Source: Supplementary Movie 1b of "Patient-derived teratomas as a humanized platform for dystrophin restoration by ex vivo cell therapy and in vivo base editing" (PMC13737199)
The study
The authors take induced pluripotent stem (iPS) cells from a DMD patient with a nonsense mutation in exon 6 of the DMD gene (c.433 C>T), edit that mutation with an adenine base editor, and compare mutant (M) and edited (E) cells after differentiation in culture and in teratomas grown in mice.

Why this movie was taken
It is part of the check on differentiation towards cardiomyocytes (CM). The supplement labels Movie 1A as M-CM and Movie 1B as E-CM, so this file should show the edited cells. They were differentiated as a monolayer by switching Wnt signalling on and then off; the paper follows this over 16 days, but the exact day filmed is not stated. The view is a single greyscale panel, apparently bright-field, with no fluorescent marker. No clock or scale bar is visible; frame interval and scale are not given. The file has 2015 frames, about 239 of them distinct.

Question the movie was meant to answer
What do edited cells look like after cardiomyocyte differentiation, and what movement, if any, does the culture show?

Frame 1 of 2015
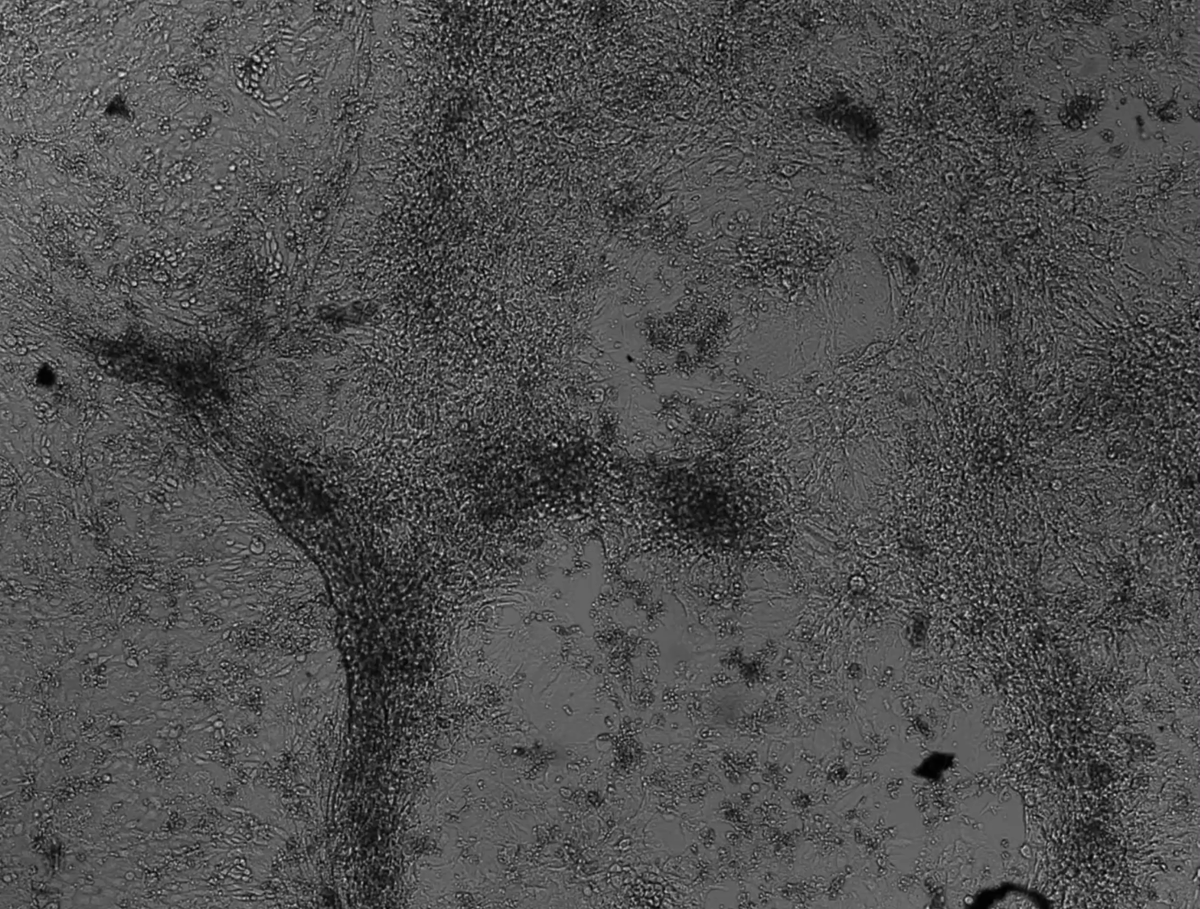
Edited DMD-patient iPS cells have been driven toward heart muscle here, and the culture has drawn itself into thick, branching cellular cords joined to a thinner sheet. In this protocol, Wnt activation pushes pluripotent cells into mesoderm and its later inhibition favours cardiac fate, usually leaving cardiomyocytes mixed with fibroblast-like cells. In working cardiomyocytes, an action potential admits calcium, the sarcoplasmic reticulum releases more, and sarcomeres shorten; gap junctions pass the excitation on, so connected cells twitch together. Dystrophin ties the actin cytoskeleton to the membrane and matrix, protecting the membrane under that load. It is not strictly needed for beating, so movement would test contractile differentiation rather than dystrophin rescue.

The cells are most heavily piled up in a Y-shaped junction, where multilayering blocks light, and its smooth, concave edge with elongated cells running alongside suggests the cord is under tension. Flat, spread cells occupy the thinner sheet, while nearly bare patches carry small rounded cells and clumps, probably dead or detaching cells, common in this differentiation. A single unlabelled frame cannot identify cardiomyocytes or show beating. The cords are the likeliest place for it: rhythmic, recoiling shortening would indicate contraction, whereas a uniform shift of everything would mean stage or medium movement.

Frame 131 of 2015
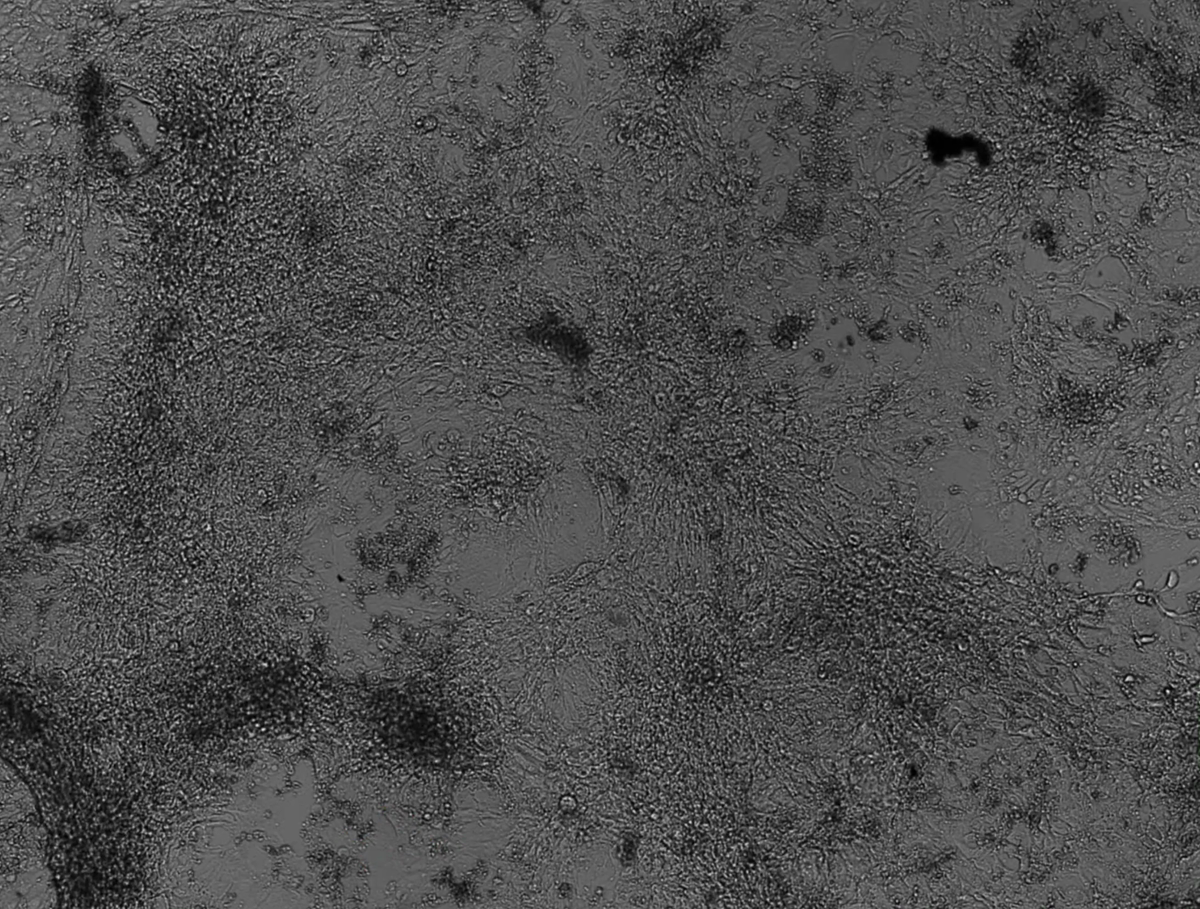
The culture itself did not visibly change: the Y-shaped cord, the clumps and the cell-poor gaps all shifted together and kept their spacing, so the operator moved the stage and this was not contraction. Before and after that shift, no cord shortens and recoils, although brief or very small twitches could have been missed.

The newly exposed region shows how the sheet is organised farther out. Elongated cells converge on a dense, fan-shaped mass and spread from it into thinner tissue. Cells aligned like this probably lie along lines of tension: actomyosin pulling through adhesions and matrix gathers neighbours into ridges and orients them. Fibroblast-like cells do this as readily as cardiomyocytes, so alignment alone does not show cardiac identity. Refractile, rounded cells near the fan's tapering end are probably loosely attached or dying, which fits the uneven survival suggested earlier.

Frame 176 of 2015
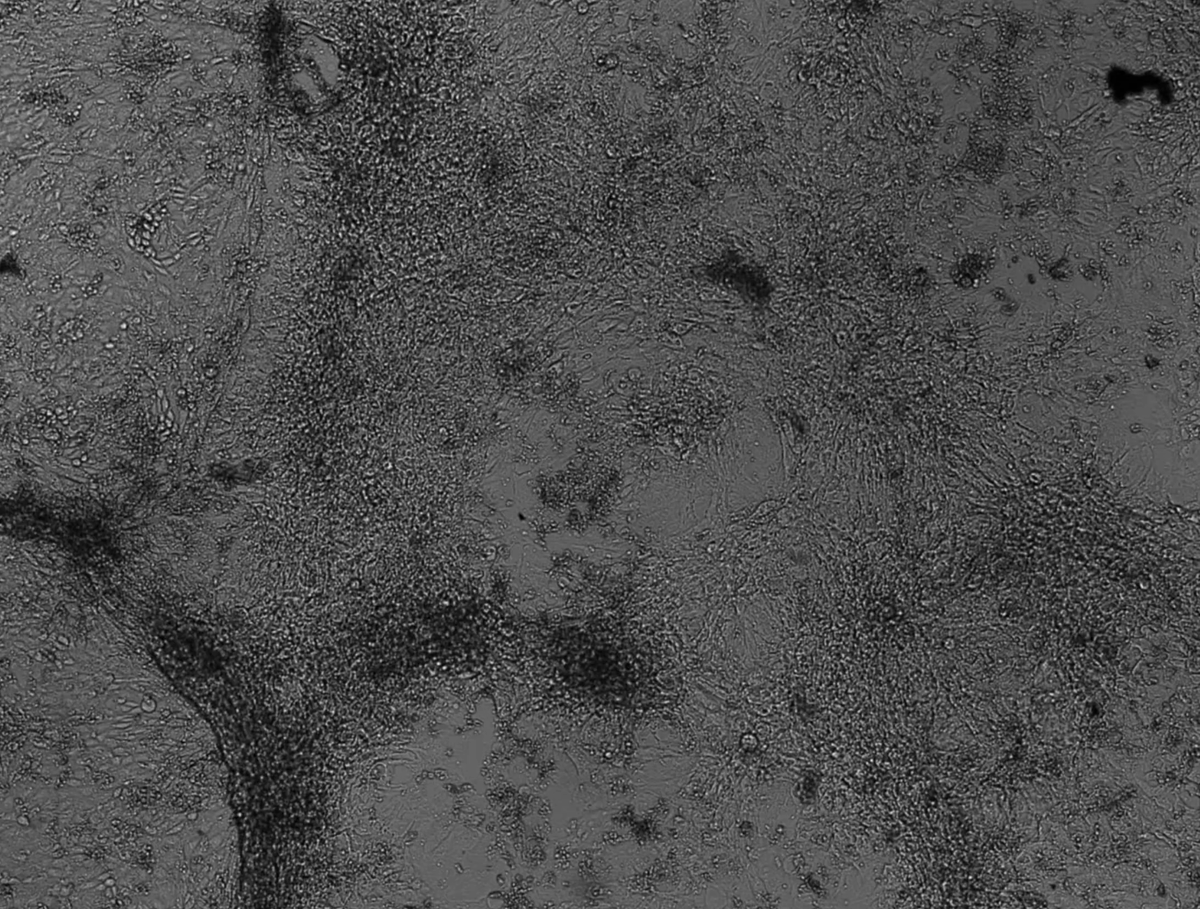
The edited culture shows no contraction over this interval. The cords, isolated clumps and bare patches all travel together by the same amount and keep their spacing, so the stage moved again, first mainly along one axis and then the other. A beating cord would shorten against its neighbours and spring back. This is still weak evidence against beating: motion blurs the cells for much of the interval, and few distinct images are recorded while the dish is still.

The move shows more of the Y-shaped cord. One arm narrows into a bridge of elongated, parallel cells that ends in a second dense node, while flat, spread cells lie beyond its smooth concave edge. Thick nodes joined by aligned bridges fit the earlier idea of tension, with cells probably pulling on each other and on shared matrix until the sheet condensed. If cardiomyocytes populate these bridges, they could carry excitation between nodes, but nothing here shows that they do.

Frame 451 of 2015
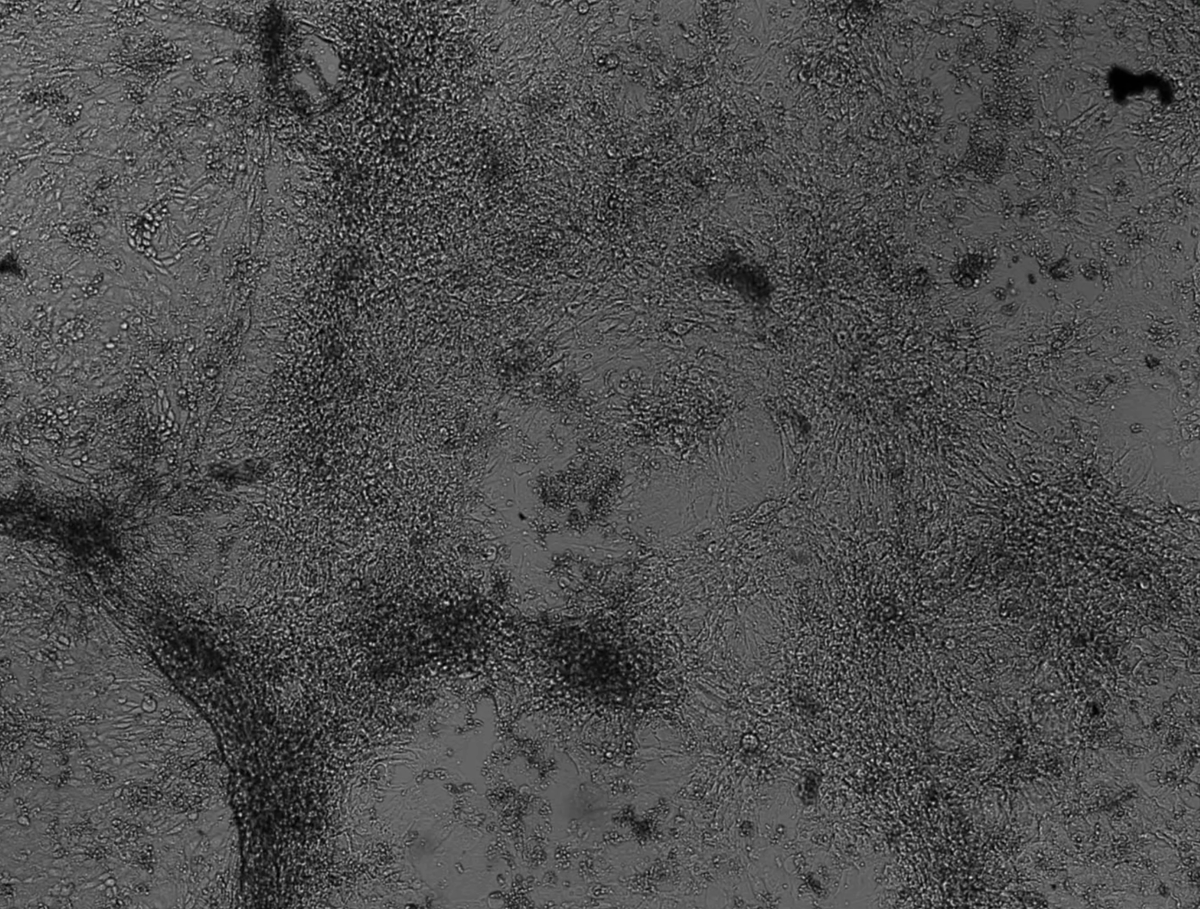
The edited culture is beating. With the stage at rest, the tissue twice shortens and springs fully back (about frames 213–240 and 329–355), lying still for about 90 frames in between. The crowded tissue beside the Y-shaped cord pulls inward most, by roughly 10 µm; cells around the darker of the paired nodes are drawn toward it by 6–8 µm, and one arm of the cord slides about 5 µm along its length. The thin sheet beyond the cord's concave edge does not move at all, so this is not stage or medium movement.

Coordinated shortening that relaxes and repeats with the same pattern is what electrically coupled cardiomyocytes produce, and fibroblast-like cells do not twitch this way. Without a marker this is still an inference, but a strong one. The fan moves little and slightly late, perhaps because excitation or pull reaches it last. Faint, out-of-focus shadows over the bare patch drift independently and are probably loose cells or debris.

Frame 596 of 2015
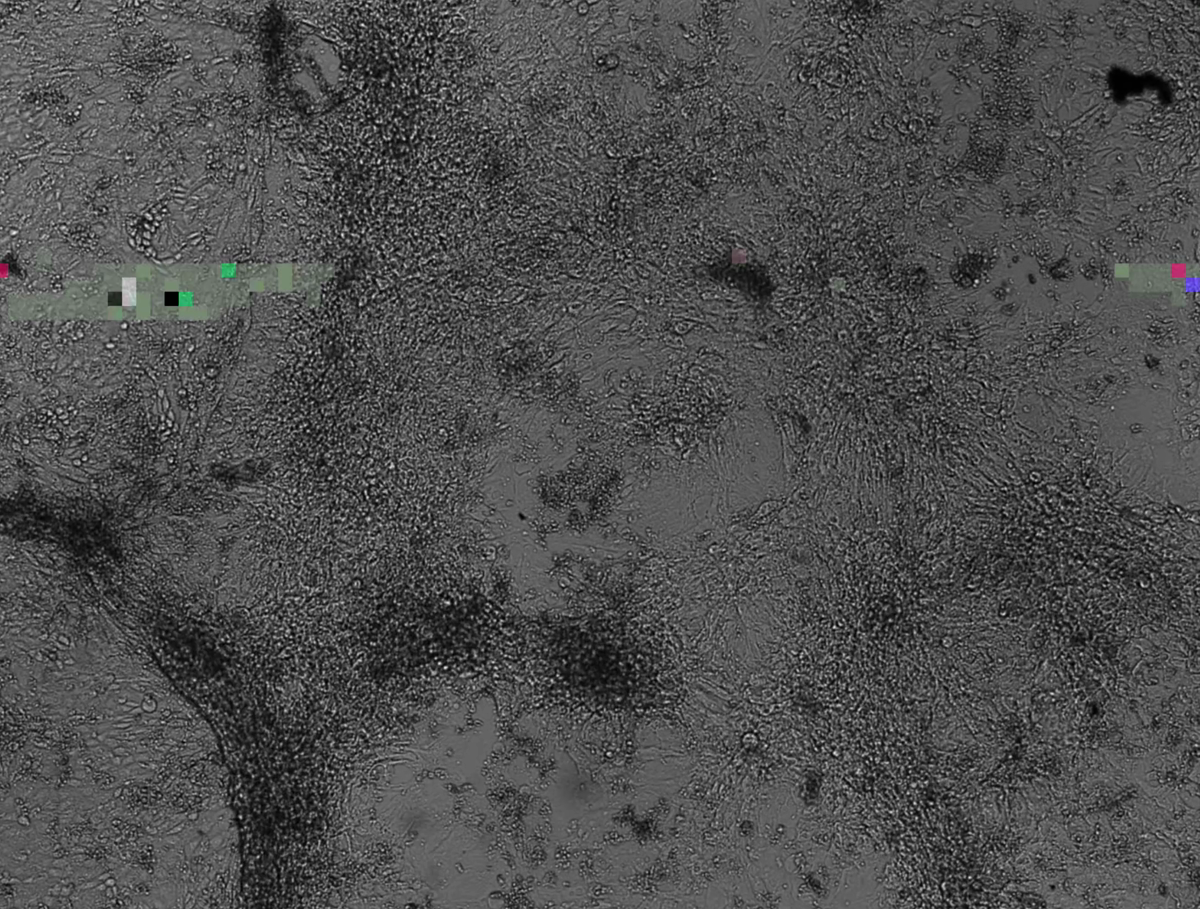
The edited culture keeps beating, with two more contractions that begin about 120 frames apart (near frames 453 and 573). Each lasts roughly 30 frames, about a quarter of the cycle, and repeats the earlier pattern: the crowded tissue beside the Y-shaped cord pulls in by about 10 µm, cells close on the darker node by 6–8 µm, and the cord's arm shortens along its length while its outer sheet stays still. By the end of the interval the second beat is nearly relaxed. The coloured blocks crossing the thinner sheet are corrupted video, not a calcium event.

Such a steady interval suggests that one pacemaking source drives the whole field, with gap junctions probably carrying the excitation between cord, nodes and sheet. The thin strands beside the nodes are tugged and released with each beat, so non-beating or flatter cells there are probably loaded passively. Faint shadows over the bare patch shift slightly and independently, again fitting loose material in the medium.

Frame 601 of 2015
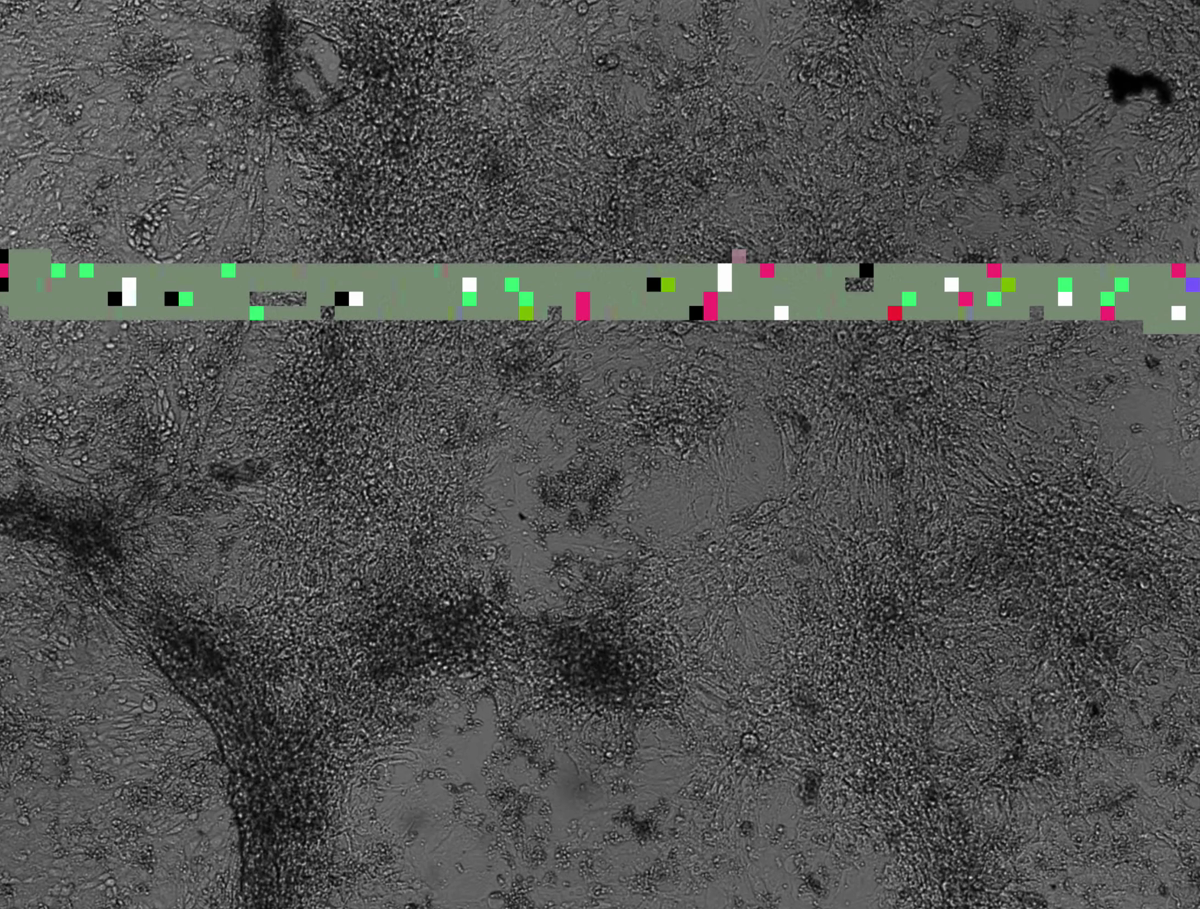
The edited culture finishes relaxing from the beat that began near frame 573. Over these few frames the crowded tissue beside the Y-shaped cord, the cord's stem, the cells below the darker node and the fan each slip back by the last 1–3 µm to their resting positions. In working cardiomyocytes this slow tail of relaxation reflects calcium being pumped back into the sarcoplasmic reticulum and out of the cell, so that sarcomeres lengthen again; here the stretched sheet and matrix probably help to pull the tissue back.

The movement is small and easy to overlook, but it is uneven from region to region, and the outer sheet does not share it, so it is tissue recoil rather than a stage shift. The corrupted video now spans the full width and hides a strip of the sheet, including a dense clump above the fan, so nothing can be said about cells there.

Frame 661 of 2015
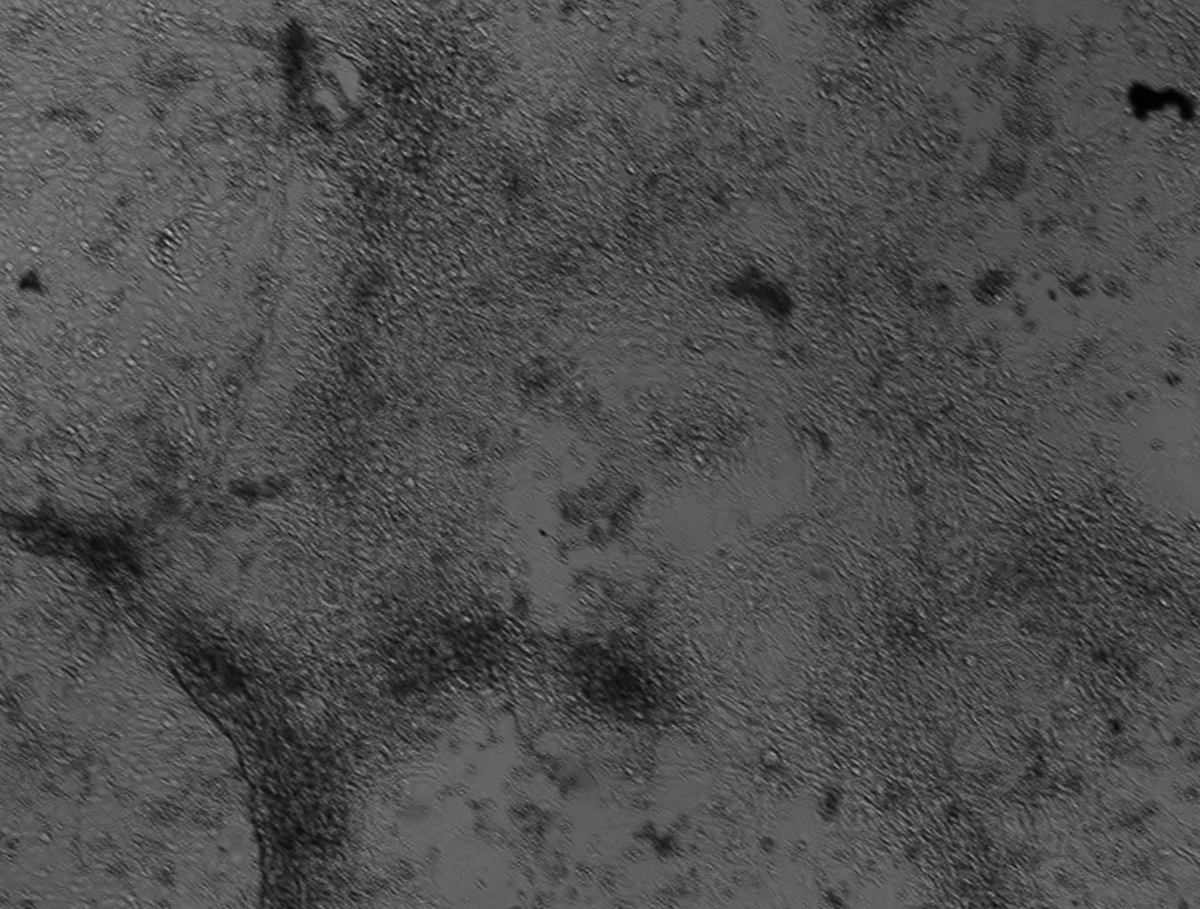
The edited culture rests between beats and is then carried away as a whole. While the dish is still, the Y-shaped cord, paired nodes and fan keep their outlines and spacing, which is the relaxed phase expected here: beats have been starting about every 120 frames, and the last ended near the start of this interval. By the end, the cord, both nodes and the isolated clumps have all moved by about the same small distance in one diagonal direction, which fits stage movement. A contracting cord would instead have closed the gap to its neighbours or deformed the thinner sheet.

The fine diagonal grain now running through the sheet is motion blur, not cells turning to align with a new line of tension. The dense clump above the fan is visible again beside a few smaller ones, now that the corrupted strip has cleared. These clumps are probably piled-up or detaching cells.

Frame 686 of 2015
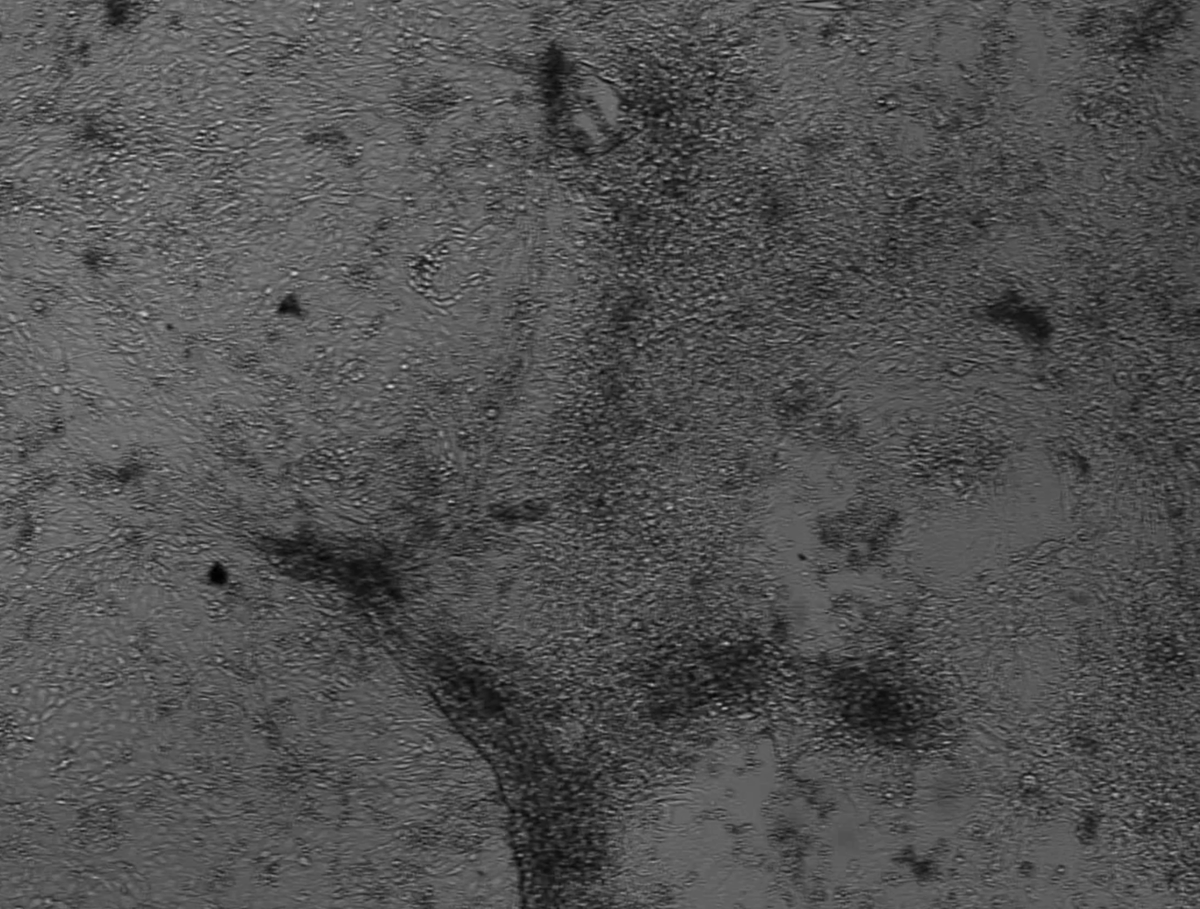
The stage carries the edited culture sideways: the cord, the paired nodes and the isolated clumps all travel together, quickly and then more slowly, and keep their spacing. No beat can be made out, and none is expected yet, because contractions have been starting about every 120 frames and the last began near frame 573. With the dish moving for most of the interval and smearing the cells, a small twitch could not be picked out anyway.

The view now takes in the far end of one arm of the Y-shaped cord, which tapers and frays into the thinner sheet instead of ending in another node. Such a tip is probably where tension in the cord is handed over to flatter cells, spread across many adhesions to the dish and matrix. Because the cord beats, watching this end at rest would show how far each pull reaches. The compact, dark clump beside it is probably piled-up or dying cells.

